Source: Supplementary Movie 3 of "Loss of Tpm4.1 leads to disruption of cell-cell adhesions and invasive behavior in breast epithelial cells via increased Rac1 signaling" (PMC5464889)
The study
The authors use siRNA to deplete either of two tropomyosin isoforms made from the TPM4 gene, Tpm4.1 (high molecular weight) or Tpm4.2 (low molecular weight), in cultured human breast epithelial cells, and examine cell-cell adhesion, the actin cytoskeleton, migration and invasion.

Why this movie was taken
It is one of three time-lapse films of untransformed MCF10A cells, treated with scrambled, Tpm4.1 or Tpm4.2 siRNA. From the file order this should be the Tpm4.2 siRNA film, but nothing in the frames names the treatment, so this is not certain. Cells are on laminin-coated glass, imaged live by differential interference contrast (DIC); there is no fluorescent marker, and grey shading reflects optical relief. Single panel. Frames are 5 min apart, 66 frames; the printed clock (h:min:s) runs from 00:00:00 to about 05:25:00. A white scale bar is at lower right; it is 20 µm in the matching figure, but its length is not stated for the movie. The matching figure marks dividing cells.

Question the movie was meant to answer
How do the cells, including those that divide, behave towards their neighbours over time under this treatment?

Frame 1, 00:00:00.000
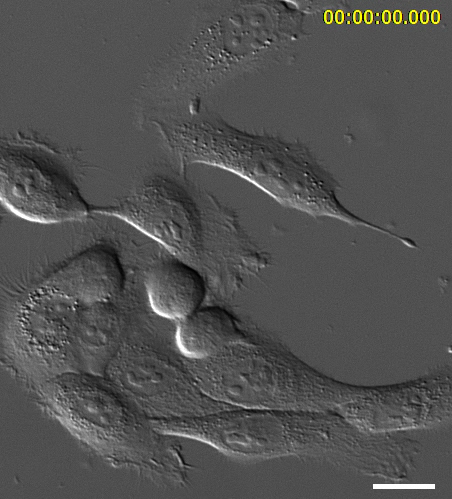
MCF10A breast epithelial cells normally gather into islands on laminin: integrins hold them to the glass, while E-cadherin junctions, backed by actin, hold them to each other. Tropomyosins coat actin filaments and influence their stability and which myosins and other proteins bind them. Losing a TPM4 isoform (probably Tpm4.2 here, though the frames do not name the treatment) could therefore alter junctions, contraction and crawling. Division tests adhesion hard, because a cell must round up, pinch in two and spread again without losing its neighbours.

At the start the cells form a loose, incomplete group. The lower cells lie side by side with closely apposed borders, and the smooth concave edge facing open glass suggests a contractile actin bundle under tension. Elsewhere contact is slight: two cells at the upper left meet only through a narrow tether, and an elongated cell outside the island trails a long, thin tail, as migrating cells do when the rear detaches slowly. Fine spikes fringe several margins, either filopodia or retraction fibres.

Within the group, two tall, rounded cells without visible nuclei meet at a narrow neck, most likely daughters in late cytokinesis. Whether they spread and rejoin their neighbours is the thing to follow. One still image cannot tell whether the thin contacts are forming or failing.

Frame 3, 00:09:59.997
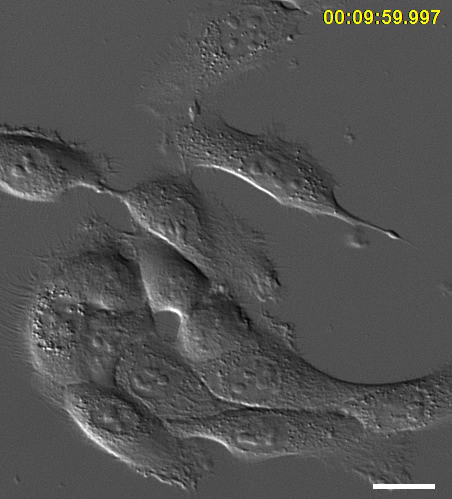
The two daughters are leaving mitotic rounding and spreading again: within ten minutes both flatten, and the upper one changes from a ball to a broad wedge pressed against the cells on either side. As mitotic kinases switch off, cortical tension normally falls and integrin adhesions regrow, which probably drives this. Ruffles also appear on the open edge beside the lower daughter, though their owner is unclear. The daughters still touch, but DIC cannot show whether the bridge between them has been cut.

Re-spreading has not sealed the group. A smooth gap, apparently bare glass, has opened beside the daughters' junction where thin cytoplasm lay before, probably because a neighbour's lamella pulled back.

The granule-ringed cell has drawn inward, leaving a fan of fine fibres, so the spikes there are mainly retraction fibres. The outlying cell's tail shortens behind a similar thread, and its opposite end also draws in. The upper-left tether holds and shortens as its left-hand cell stretches toward its partner.

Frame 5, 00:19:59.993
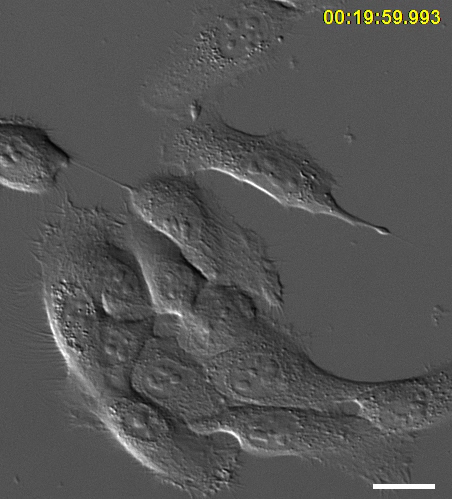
The island is compacting on one side while its weakest link is drawn out. The granule-ringed cell and its neighbours shift inward together, keeping their shared borders and leaving longer retraction fibres. Their free margins straighten into one smooth arc, which suggests actomyosin tension carried from cell to cell. The lowest cell pushes its ruffling front along the island, so crawling probably contributes too.

The upper-left tether, still short at 15 minutes, is a long, hair-thin thread by 20. The left-hand cell has let go of most of its contact and recoiled, so its earlier stretch toward its partner did not strengthen adhesion.

Both daughters now show nuclear outlines, with nucleoli in the upper one, as expected after mitotic exit. The lower daughter spreads a thin sheet against, or over, its neighbours, and texture returning to the nearby gap suggests cytoplasm is covering it. A smaller gap opens where the right-hand cell meets the island, so contacts are failing locally while others hold.

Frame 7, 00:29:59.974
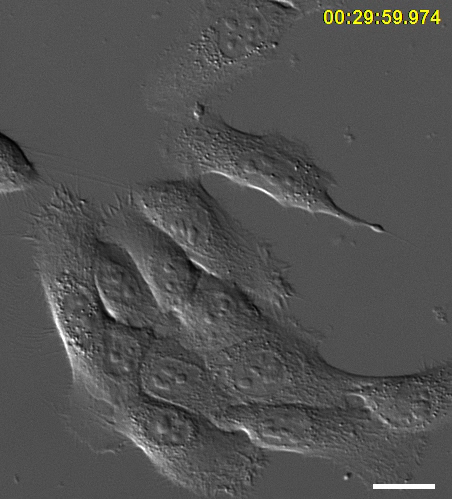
The island is switching from compaction to spreading on its formerly taut side. The lowest cell keeps crawling along the group and its nucleus moves away from the nearly stationary granule-ringed cell. Between them the smooth arc breaks into two segments, and a thin sheet with a ruffled edge spreads out over the glass. Probably actin polymerisation now outweighs contraction there, so the tension inferred earlier was not a lasting, continuous cable. DIC does not show which cell owns the sheet.

The upper-left partner withdraws almost out of view. By 25 minutes its tether has given way to fine, roughly parallel retraction fibres, so that contact has effectively failed. The island's spiky margin advances toward the vacated space.

The daughters keep reintegrating. Nucleoli now show in the lower one too, the upper one extends a flat process between its neighbours, and cytoplasm largely covers the gap beside their junction. The break beside the right-hand cell persists, with a jagged edge.

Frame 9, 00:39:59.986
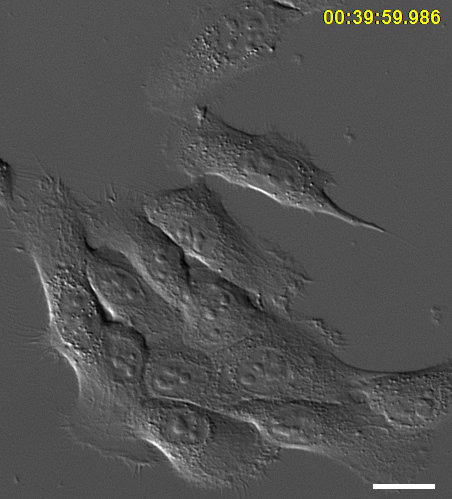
The island is now spreading on several free margins at once. The granule-ringed cell reverses its inward move: its outer border bulges back over ground still marked by retraction fibres, probably reusing adhesions left there. Below it the ruffle-edged sheet keeps advancing and becomes more continuous, while the lowest cell's nucleus moves farther along the island. On the opposite side the elongated cell above the daughters pushes its ruffled front forward, and fresh ruffles rise on the island's edge just beyond it. Such scattered protrusion suggests that local actin assembly drives each front.

At the upper left, the island's lamella fills much of the vacated space and lies close to what remains visible of the withdrawn partner. Contact may be re-forming, but DIC cannot show a junction.

The lower daughter flattens further and its nucleus becomes clearer; the gap beside it stays covered. A dark notch persists between the daughters, and steep steps sharpen along the borders near the granule-ringed cell, so spreading has not produced a smooth, even sheet.

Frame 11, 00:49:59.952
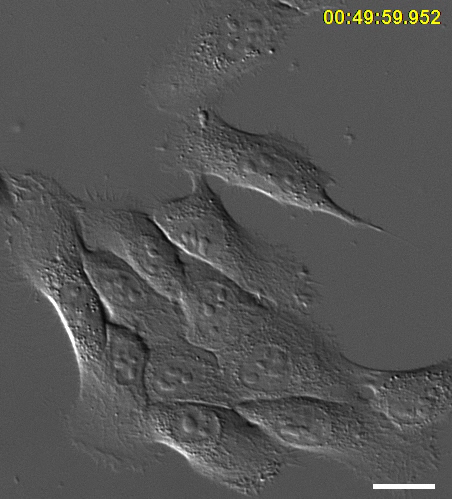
The island is pulling tight again on its formerly spreading side, so the granule-ringed cell's outward bulge was short-lived. Its outer border straightens by 45 minutes and is a smooth concave arc by 50, while its granules and body stretch along the arc. Any adhesions regained there did not hold, and actomyosin tension between fewer anchor points probably shapes the new edge. Its upper-left end keeps broad, folded lamella spread toward the withdrawn partner.

The elongated cell above the daughters draws back from the outlying cell, but a narrow bridge still joins them. This contact is being stretched much as the failed tether was. The fresh ruffles on the island's edge nearby have vanished.

The lower daughter keeps spreading inside the group: its thin sheet pushes a sharper edge between, or over, two neighbours, and the notch beside its sister softens. The lowest cell's nucleus moves farther along the island as its fan-shaped front narrows and ruffles, so its body is catching up with its front.

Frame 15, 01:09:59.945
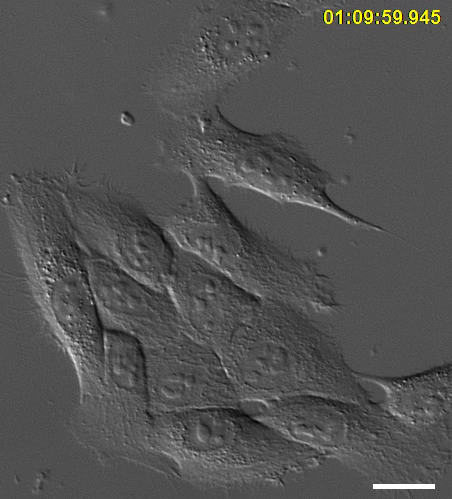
The island's taut side gives way again to spreading. The granule-ringed cell's smooth arc softens after 55 minutes, and by 70 a thin, fringed lamella bulges from its middle, leaving only a short concave segment below. At its upper-left end the cell narrows and loses proximity to the partner, so the possible re-forming contact did not last. The lowest cell broadens its front, filling the indentation beside the adjoining sheet.

Inside the group, borders straighten and fine parallel lines appear in several cells, probably actin bundles or membrane folds under tension. The lower daughter's sheet lengthens between, or over, its neighbours, while the upper daughter stretches toward the free margin; they still touch.

Cohesion is uneven. A smooth, rounded pocket opens by 65 minutes where the lowest cell meets two neighbours, and the gap beside the right-hand cell enlarges. Pulling at these multicellular corners could part them, though DIC cannot exclude trapped fluid. The bridge to the outlying cell thins by 60 minutes, then thickens without breaking.

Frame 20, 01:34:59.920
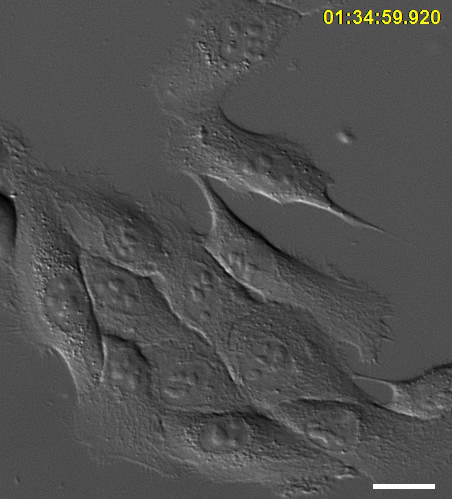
The elongated cell above the daughters is crawling forward, trading contact with the group for a polarised shape. Its ruffled front fans out toward the right-hand cell, its nucleus follows, and its rear narrows into a long, curved tail still joined to the outlying cell. That bridge therefore holds even while the cell pulls away. From about 1:20 a thin, fringed lamella enters the space beside the tail. It lies directly ahead of the lower daughter's nucleus, so that daughter is probably taking over the freed margin and has regained protrusive activity within about 90 minutes of division.

Inside the group, adhesion is partly repaired. The rounded pocket at the lower corner shrinks and closes within about 15 minutes, and a nearly continuous border now runs along several cells, including both daughters, whose nuclei stay neighbours. The gap beside the right-hand cell instead lengthens, bounded by thin strands.

The granule-ringed cell spreads, pulls its edge smooth briefly, then spreads again. A ruffling cell, probably the lost partner, returns at its upper-left end; they appear to touch, though DIC cannot show a junction. The lowest cell likewise draws its front in before raising fresh ruffles.

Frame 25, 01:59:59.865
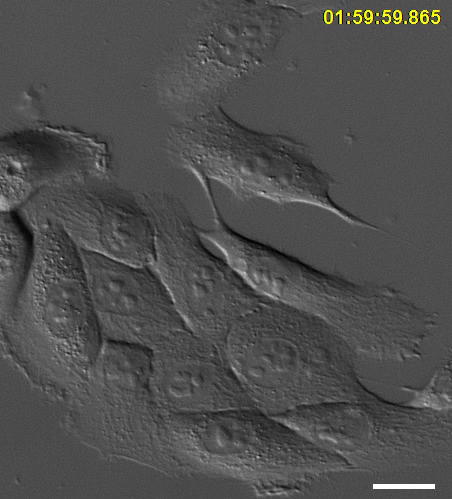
A cell entering at the upper left, probably the returning partner, is now rebuilding contact with the group. Its ruffled front advances steadily along the island's margin, and by two hours its thick body follows, so it is crawling in rather than just probing. A second cell presses in below it against the granule-ringed cell; steep edges between them show apposition, but not mature junctions. The taut arc beside the granule-ringed cell gives way after 1:50 to a broad, ruffle-edged lamella, whose owner is unclear.

On the far side, contacts still loosen. The right-hand cell draws away, the strand closing its gap breaks, and the gap opens into a smooth, concave notch, with the cells still joined below. The elongated cell keeps advancing, nucleus included. Its tail thins but holds the outlying cell, while a slit opens between its rear and the island.

Inside, the long border loses relief midway, probably as cells flatten there. The border between the two daughters sharpens beside the upper one's nucleus, so the sisters now meet along a defined line. This fits a young junction forming where they divided, though DIC shows only the line.

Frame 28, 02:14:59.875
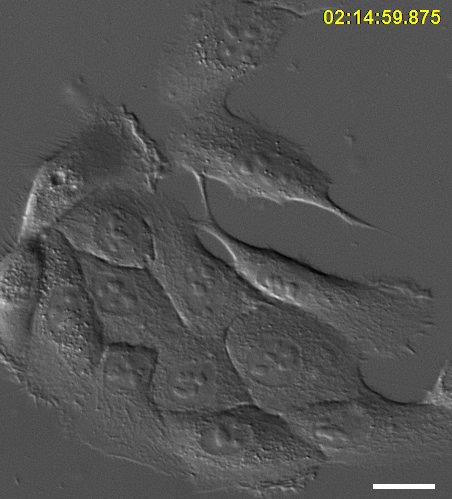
The upper-left newcomer is completing a directed crawl along the island rather than merging into it. Its ruffled front advances at every step and almost reaches the outlying cell; its nucleus follows, and its rear peels away, leaving a steep edge and a fan of retraction fibres. Actin assembly at the front and contraction at the rear probably drive this. Its flank stays against the island along a smooth curved border, so contact lengthens while the cell slides past. The second newcomer shifts its granular body farther in against the granule-ringed cell.

Across the group, the elongated cell's nucleus moves forward while its front stops gaining ground and ruffles mainly along one side. Its tail still holds the outlying cell, but the slit at its rear rounds open, probably under pull. The notch beside the right-hand cell persists as that cell retreats slightly.

The lowest cell withdraws its pointed end from its neighbour as a broad ruffled margin spreads beneath it, another trade of position without leaving the island. No cell rounds for division.

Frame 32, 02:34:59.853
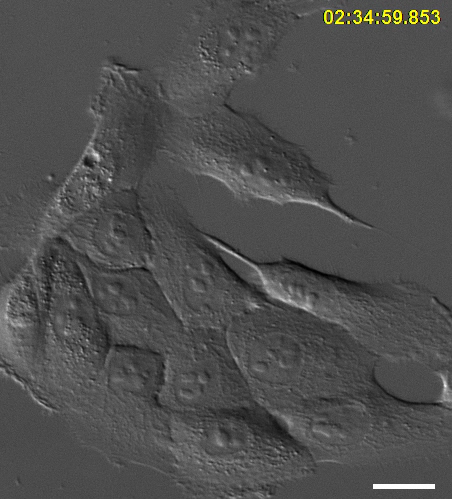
The outlying cell is exchanging one partner for another. Its long-lasting bridge to the elongated cell fails between 2:20 and 2:25, leaving at most a hair-thin fibre. The freed tail recoils only partway and stays lodged beside the island, so adhesion probably still holds the rear there. Meanwhile the upper-left newcomer's front turns away from the island's margin as its flank meets the outlying cell, and by 2:35 their thin margins abut or overlap. Its vacuole-bearing body follows while its rear stretches smooth and taut, suggesting contraction against lasting attachment to the island. The upper daughter extends toward it. From 2:30 a thin, fibrous sheet of unclear owner spreads over the outer glass against that same rear, so its anchorage may involve more than the island.

The elongated cell's nucleus also advances, and its lamella reaches out over the open side of the notch. By 2:35 the notch has become an enclosed oval, bordered by that lamella and the right-hand cell. Protrusion is thus linking the two cells again, though DIC cannot tell overlap from a junction. Inside the island, both daughters and their neighbours mostly hold their places, so the remodelling is concentrated at its margins.

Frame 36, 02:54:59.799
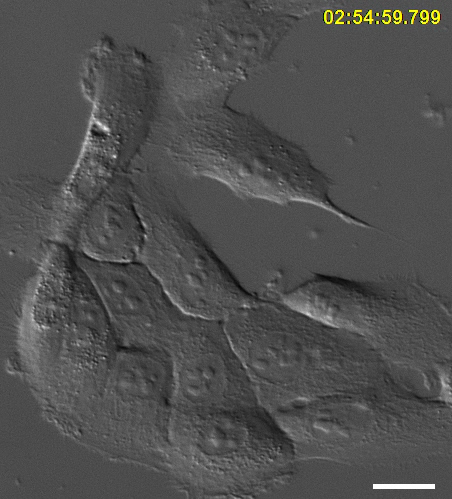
The elongated cell finally releases its rear. The lodged tail and its slit persist to 2:45, then by 2:50 the tail has collapsed into a knobbly clump at a blunt cell end. This fast release after slow stretching suggests that the last adhesions failed under tension. The lower daughter, which lay against that tail, now has a smooth, straight free margin. At the elongated cell's other end, cytoplasm spreads over the oval gap, mostly between 2:45 and 2:55, so contact is gained at one end while it is lost at the other.

The first newcomer keeps crawling away from the island with a ruffled front and a stretched rear. Its flank partly parts from the outlying cell by 2:45, leaving fine strands, and a lamella, probably the lower daughter's, then moves into the opening.

The second newcomer is drawn inward as the groove beside the granule-ringed cell fades, through tighter packing or overlap. The upper daughter compacts into a rounded wedge. Its borders with its sister and with the interior cell sharpen, and the central borders join into a more continuous line, consistent with interior cohesion holding under tension.

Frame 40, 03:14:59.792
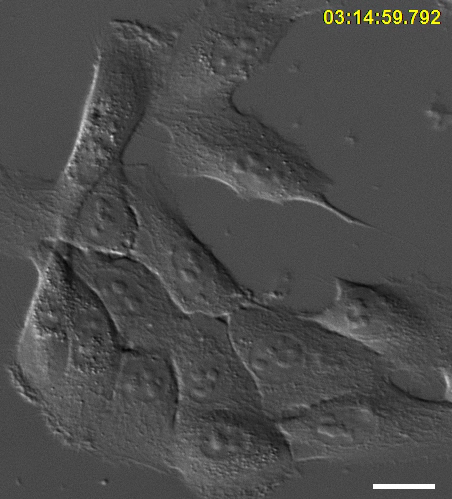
The island is pulling back from the outlying cell. The thin lamella that had filled the space beneath it, probably the lower daughter's, withdraws from 3:00, and by 3:15 smooth glass separates them, crossed at first by hair-thin fibres. That contact lasted only minutes, probably because it retracted before stable junctions formed. The first newcomer now bridges the two sides: its ruffled front turns toward the outlying cells while its long, taut rear stays on the island.

The elongated cell keeps moving its nucleus away, and its rear becomes smoothly concave. The knobbly clump stays on the island's margin, so it is probably tail material left behind rather than part of the cell end. The oval gap reopens from 3:00, so the earlier coverage was not lasting repair.

The second newcomer now forms the outer edge beside the granule-ringed cell. Its outer margin tightens into a smooth, partly concave edge from 3:05 while ruffles advance below, pairing contraction with protrusion. A thin line also reappears between the two granular cells, so they have packed together rather than merged from view. Interior borders stay closely apposed, supporting stronger cohesion inside than at the edges.

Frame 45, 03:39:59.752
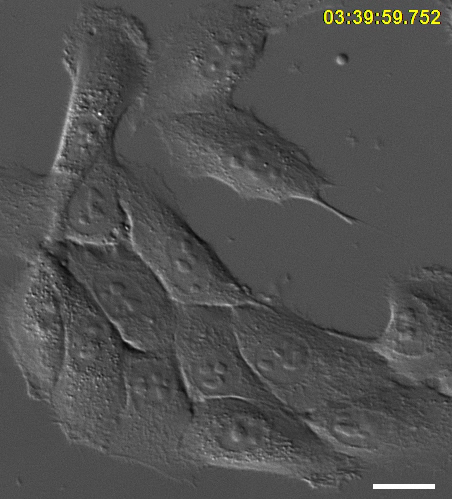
The lowest cell is polarising and crawling along the island. Its rounded body elongates from about 3:25, a ruffled front pushes against, or over, the cell ahead, and its nucleus follows. Its former outer lamella withdraws to a steep, narrow margin, probably because actin assembly now concentrates at the new front. Its border with the cells behind straightens but stays closed, so it moves without opening a gap.

The elongated cell retreats farther, stretching its remaining contact with the island; by 3:40 its rear and the island's margin form one smooth concave edge, suggesting shared tension. From 3:25 the cell's lower lamella spreads over the oval gap beneath it and nearly covers it by 3:40, so contact there is cycling rather than simply failing. The knobbly clump also dwindles.

The second newcomer swaps its taut edge for a broad lamella after 3:20 and keeps a sharp border with the granule-ringed cell. Other kinked interior borders straighten, consistent with junctions bearing load. Between the daughters a dark, beaded line deepens, with small vesicle-like bodies at its inner end; a narrow slit, a fold or an overlap would look alike here. The first newcomer redirects its ruffles repeatedly, still anchored behind. No cell rounds for division.

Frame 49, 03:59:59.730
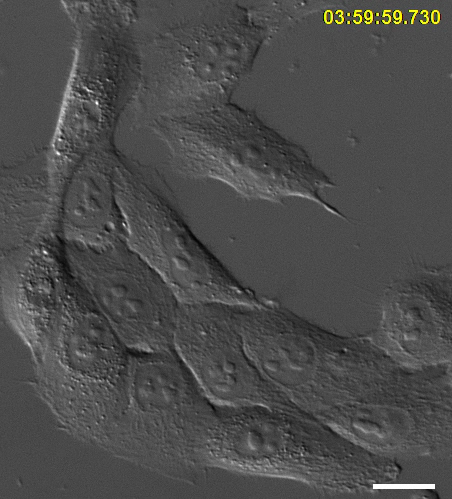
The lower side of the island is moving as a loosely coupled group. The lowest cell advances its nucleus and front along the island, and the cell ahead shifts its nucleus the same way, while the interior cell behind follows less. Their shared border lengthens and tilts without parting, consistent with junctions passing on some of the pull, although each cell could also be crawling independently. The lowest cell's ruffles spread along its lower side at 3:50, then narrow to a steep front by 4:00.

The elongated cell stops retreating and swaps its smooth, concave rear for a fringed lamella after 3:45, so local protrusion now outweighs contraction and contact with the island persists. The first newcomer briefly ruffles sideways at 3:45, then drives its front farther outward. The upper daughter stretches toward that cell's rear while its lower border, against the interior cell, becomes ragged. A dark line still marks its border with its sister, but the two do not separate.

On the outer side, the granular cells draw in part of their lamella and the groove between them fades, probably through overlap or flattening. No cell rounds for division.

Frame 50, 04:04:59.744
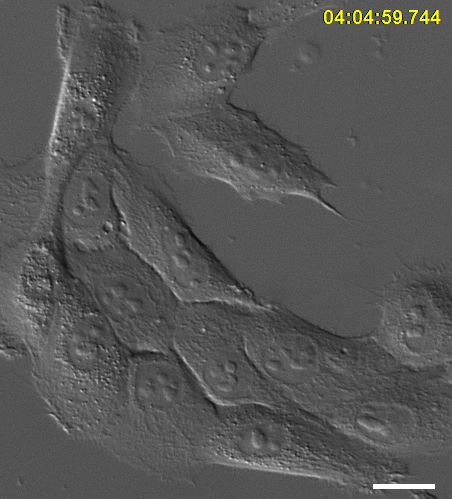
The island's outer edge is protruding quickly again while its interior stays put. Within five minutes a thin, ruffle-edged lamella spreads past the upper granular cell, over glass that had lain beyond its steep margin, so the recent drawing-in was brief. Fast actin assembly probably drives this; DIC does not show whether the sheet belongs to that cell or to one behind it. Just below, the granule-ringed cell's margin draws in slightly, so protrusion and retraction remain local.

The first newcomer raises a ruffle along one flank of its front, broadening it, while its long side stays taut and its rear stays anchored to the island. The lowest cell narrows: its free side pulls into a nearly straight edge as its tip and nucleus edge forward, consistent with contraction along a polarised, crawling cell.

The elongated cell shows longer fine fibres at its island-facing margin, either filopodia or retraction fibres, but keeps contact. Most interior borders stay closed; only the daughters' shared border keeps its dark line, a possible narrow slit. No cell rounds for division.

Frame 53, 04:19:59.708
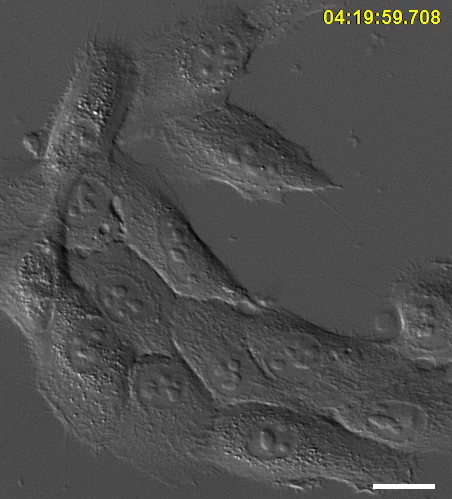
The first newcomer stops driving outward and partly reverses. Its ruffle folds back along one flank, and by 4:20 only a small clump of it remains near the cell's base, while the front draws in and its nucleus slips back toward the island. Fine fibres line the vacated front and flank, so front adhesions probably lost out to contraction while the rear stayed anchored.

The outlying cell's stretched tail holds until 4:15, then snaps back by 4:20, leaving one hair-thin fibre. At its other end, thin cytoplasm narrows the glass pocket beside the newcomer and island; contact may follow.

The lowest cell relaxes its taut free edge after 4:10 and spreads a ruffled lamella there. The cell ahead shifts its nucleus forward and its rear border steepens, without parting. The lamella beyond the upper granular cell withdraws to a smooth edge, so that protrusion was brief.

The elongated cell pulls back slightly behind a steeper margin; the ring beside it is a drifting particle, not a bleb. Interior contacts mostly hold, but the dark line between the daughters widens at one end into a small lens-shaped pocket, so the sisters' border may be partly open there. No cell rounds.

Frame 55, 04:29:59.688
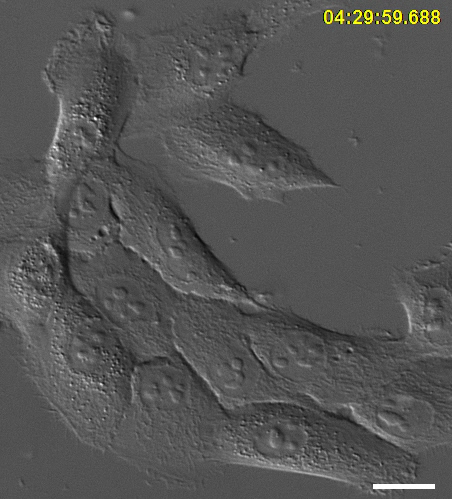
The first newcomer resumes crawling, so its reversal was a pause. A small ruffle rises along the flank of its drawn-in front by 4:25, and by 4:30 a broad, ruffle-edged lamella covers ground that carried retraction fibres. Renewed actin assembly probably outweighs contraction at the tip, while the flank behind pulls into a smooth, concave edge and the rear stays on the island. The glass pocket beside the outlying cell has not sealed.

The lowest cell trades its ruffled free margin for a taut, nearly straight one, and its nucleus edges forward as the cell ahead moves its own. Both repeat the earlier protrusion-contraction cycle, and their steep shared border stays closed.

The elongated cell draws its body and nucleus farther away, yet its lower contact holds, and a small ruffle rises on the island's edge beside it. The upper granular cell becomes more compact and shifts outward; this is not clear mitotic rounding. Interior neighbours hold, so remodelling remains mostly marginal.

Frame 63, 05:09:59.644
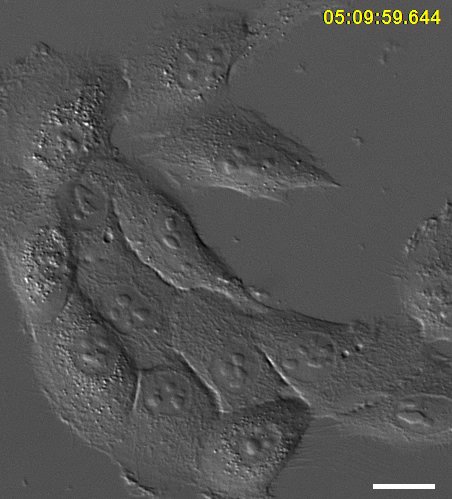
The lowest cell reverses its crawl and loses most of its side contact with the cell ahead. Its taut edge briefly relaxes into a lamella by 4:45, but from 4:50 its front draws back, leaving a fan of retraction fibres, and its nucleus follows. By 5:10 it is a compact polygon joined to the cell ahead mainly at one corner, with glass exposed where their border had stayed closed. Contraction probably outpaced front adhesion; its nucleoli persist, so this is not mitotic rounding.

The first newcomer switches front twice. By 4:35 its flank lamella is gone and the cell is a narrow, taut column with a ruffled tip reaching farther out. Ruffles then cover the flank again by 4:45–4:50, the front shrinks to a thin process by 4:55, and a broad sheet spreads from the flank over the outer glass by 5:05. The elongated cell likewise replaces its concave rear with a wide, fringed lamella facing the open space, while a small rounded pocket opens at its contact with the island.

Inside, the lens-shaped pocket between the daughters narrows and closes by about 5:05, leaving them joined along a thin line. Lower borders straighten and sharpen, suggesting that interior junctions still bear load while marginal contacts peel.

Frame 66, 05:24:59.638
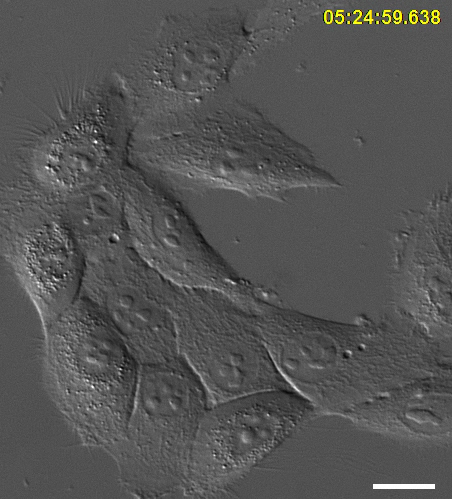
The island ends the film by contracting along its outer side. The first newcomer pulls in the broad sheet it had just spread: spikes fringe its margin by 5:15, and by 5:25 it is compact and granular, with long retraction fibres fanning over the vacated glass. Its flank protrusion therefore lasted only about 15–20 minutes. The upper daughter beside it shifts its nucleus inward too. Below, the free margin draws into a smooth, concave arc between the other two granular cells and the lower lamella recedes, so actomyosin tension probably outweighs protrusion along this side.

The lowest cell tilts and lengthens toward the cell ahead, still meeting it mainly at one corner. Its free side retracts behind fine fibres, while its border with the interior cells sharpens into a continuous line, consistent with a junction bearing tension.

On the far side, the elongated cell keeps its fringed lamella facing the open space. The two daughters end the film side by side within the island, the lower one lining its inner free margin. No cell rounds. Interior contacts mostly held through the film while marginal ones cycled, but a single film cannot assign this to tropomyosin loss.

